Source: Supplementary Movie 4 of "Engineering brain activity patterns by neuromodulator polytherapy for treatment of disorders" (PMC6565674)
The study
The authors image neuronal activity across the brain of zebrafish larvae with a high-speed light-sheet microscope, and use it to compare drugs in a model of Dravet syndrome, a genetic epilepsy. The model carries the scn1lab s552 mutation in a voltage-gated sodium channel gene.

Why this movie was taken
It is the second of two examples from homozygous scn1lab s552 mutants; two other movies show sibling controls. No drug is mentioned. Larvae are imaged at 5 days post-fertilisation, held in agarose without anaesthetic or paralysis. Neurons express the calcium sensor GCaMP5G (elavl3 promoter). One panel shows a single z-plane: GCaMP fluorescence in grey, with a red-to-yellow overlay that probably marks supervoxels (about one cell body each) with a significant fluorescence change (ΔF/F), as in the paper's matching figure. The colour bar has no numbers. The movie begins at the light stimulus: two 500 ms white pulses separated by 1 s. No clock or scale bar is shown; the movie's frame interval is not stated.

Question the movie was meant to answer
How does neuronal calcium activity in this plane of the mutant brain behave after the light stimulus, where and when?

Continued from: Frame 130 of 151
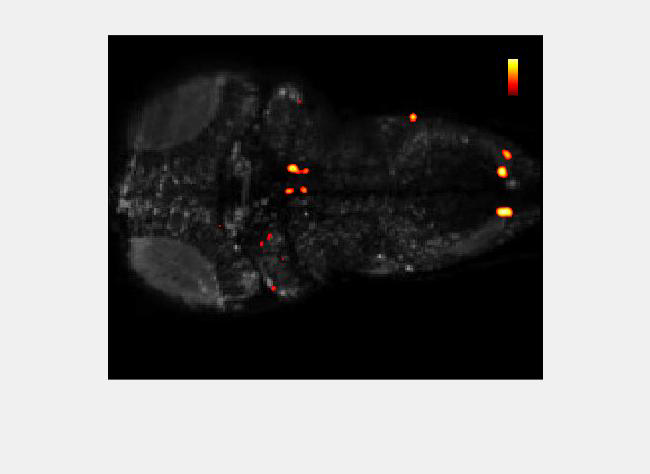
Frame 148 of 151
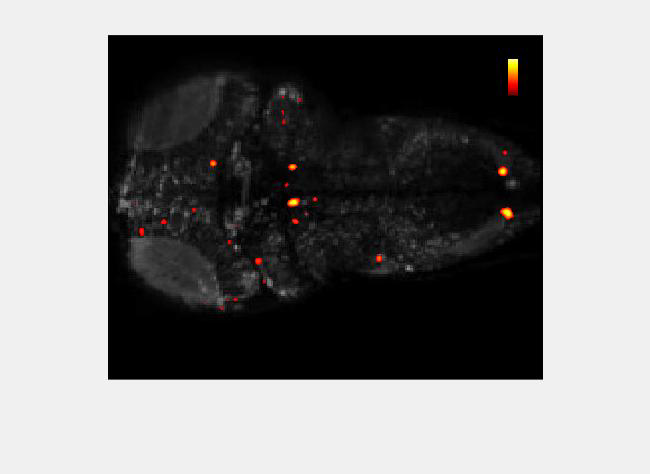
The mutant's anterior hindbrain hands activity across the midline again. The strong site on one side fades while cells opposite appear, form a row and rise to near the top of the ΔF/F scale; a more rostral pair near the midline then joins briefly. This second switch strengthens the case for mutual inhibition between sides, but the first side never falls fully silent, so suppression is partial and regular alternation remains unproven.

Near the spinal cord, one caudal site stays strong while its counterparts across the midline dim and the inner one recovers, suggesting separately regulated drive. The lateral hindbrain edges now flare mainly at different times, weakening my earlier suggestion of bilateral premotor drive.

Two cells at the tectum–cerebellum border activate, one outlasting the other, and weak sites appear between the tectal lobes. Both neuropils remain silent and no third discharge develops, so firing persists as small ensembles that inhibition probably still confines.

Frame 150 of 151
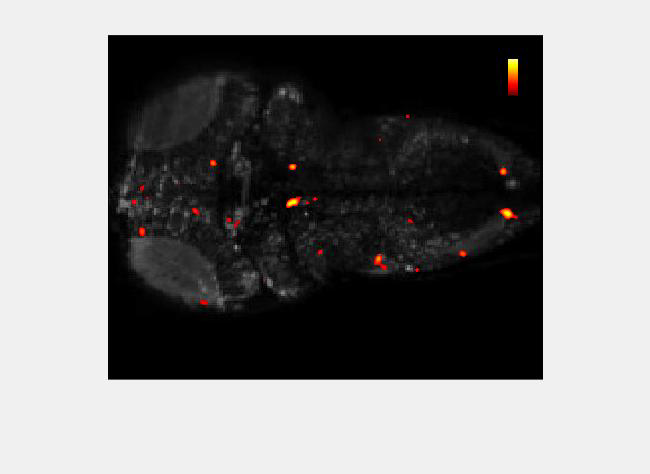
The mutant brain shows a one-frame, widespread but weak rise in signal that does not become a third discharge. Sites appear along the margins of one tectal neuropil, between the tectal lobes, at the tectum–cerebellum border, in the cerebellum's lateral part and in the lateral hindbrain; almost all stay low in ΔF/F and are gone or reduced one frame later.

A weak network volley quickly curbed by inhibition could do this. Yet the neuropil's rim lights while its centre stays silent, the reverse of the earlier focal patch, so a small movement or tilt is at least as likely. A uniform brightness change explains less, since the opposite neuropil gains only a corner site.

Firmer evidence of firing comes from cells active before and after: the anterior hindbrain midline site and one caudal site stay near the top of the scale, while the caudal counterpart dims. The lateral hindbrain cluster remains and slightly enlarges. Ongoing activity therefore still sits mainly in small hindbrain ensembles.

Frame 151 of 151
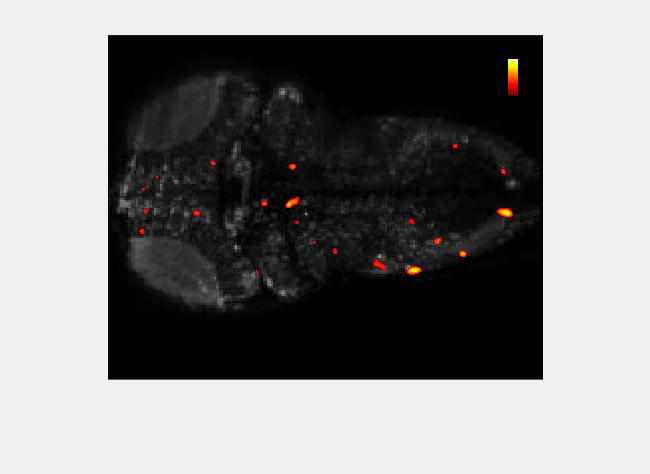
The mutant brain ends the recording still firing in small hindbrain ensembles, with activity moving caudally along one lateral hindbrain edge. There, the more rostral cells weaken to a low strip as a neighbouring site, barely above threshold one frame earlier, jumps near the top of the ΔF/F scale. Fresh drive to a second cell group is possible, but both sites lie beside bright cells at the tissue edge, where slight movement can also change ΔF/F.

The anterior hindbrain midline site dims slightly and a more rostral site joins weakly. Near the spinal cord, one site stays strong while its counterpart dims further. These familiar sites probably mark continued local firing. Border cells and the remaining neuropil margin site drop out, and both neuropils are silent.

Over this movie, two widespread discharges, the second appearing at an abrupt change in the display, gave way to shifting hindbrain ensembles rather than quiet. Weakened inhibition could explain the first, bilateral one. The later small ensembles are weaker evidence for it, because sibling controls also show a one-sided tectal discharge and then small anterior hindbrain groups.

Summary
In the larval zebrafish brain, retinal axons excite the tectum, which with other visual centres drives hindbrain premotor circuits, while inhibition limits spread. The scn1lab mutation probably weakens that balance; GCaMP5G reports the resulting firing slowly, through calcium. The frame interval is unknown, so times are frame numbers.

At stimulus onset (frame 1) about ten scattered sites were active, and until frame 13 only small local groups fired, including a brief patch in one tectal neuropil at frame 11. At frame 14 about 120 sites rose together: both tectal neuropils, the anterior hindbrain and the lateral hindbrain bands. The neuropils were nearly silent by frame 20, while the hindbrain bands declined until about frame 45; the blank frame 19 was probably an overlay dropout. A second discharge, strongest in one tectum, appeared at frame 46, extended weakly to the other side by frame 51, contracted at frame 54 and died out piecemeal by frame 73. Focal tectal events (frames 68–72 and 84–88) and small hindbrain ensembles that shifted sides followed, the latter persisting to frame 151. Movement may have contributed to both discharges; the static grey anatomy cannot show it.

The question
The movie answers this partly. It shows near-synchronous tectal and hindbrain activity (frame 14), hindbrain activity outlasting tectal activity (frames 20–45), an asymmetric discharge (frames 46–73), then local firing without a third widespread discharge. Activity recurs rather than settling into quiet.

A light-triggered first discharge is plausible: the other mutant movie and one sibling movie also show a large response at frames 15–16. Timing in the second sibling differs (frames 3 and 40), movement is unmeasured, and the frame interval is unstated. The siblings' strong tectal responses were one-sided, with fewer separate sites, so the bilateral, many-celled first discharge is what sets the mutant examples apart here; two mutant and two sibling movies cannot prove it. The second discharge resembles a sibling's.

Frames 14–45 carry a semi-transparent overlay with nearly fixed outlines that changes abruptly at frame 46, so a cut or processing change there is possible, and the order of the two discharges is less secure. Both sibling movies contain repeated stretches (frames 75–125 repeat 24–74 in one, 73–118 repeat 27–72 in the other), so joins do occur in this series.

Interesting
First, anterior hindbrain activity shifted across the midline (frames 93–101), and again by frame 148. Mutual inhibition between turn-biasing populations, suggested in other larvae [PMC4841782], could explain this. Confidence is low to moderate: there were two incomplete switches. Long recordings with tail or fictive-swim readout, then silencing one side, would test it.

Second, the constellation active in frames 14–45 closely matches that in the other mutant movie, but is shifted along the body axis relative to the anatomy, by roughly a few per cent of the imaged brain length. The anatomies also match, so both probably show one larva at neighbouring planes; either one ensemble is recruited reproducibly or one event was recorded twice, with displaced tissue or overlay. Confidence is moderate in the match, low about its cause. Raw images with a calcium-insensitive reference, in paralysed larvae, would separate these.

Third, one patch in the neuropil that was weaker in the second discharge lit three times in much the same place (frames 11, 68–72 and 84–88). It may be a recurring tectal assembly, which in other larvae can form without retinal input [PMC6021757], or its retinal input. Confidence is moderate that the activity is local, low about its source. Imaging in darkness and after eye removal would distinguish them.

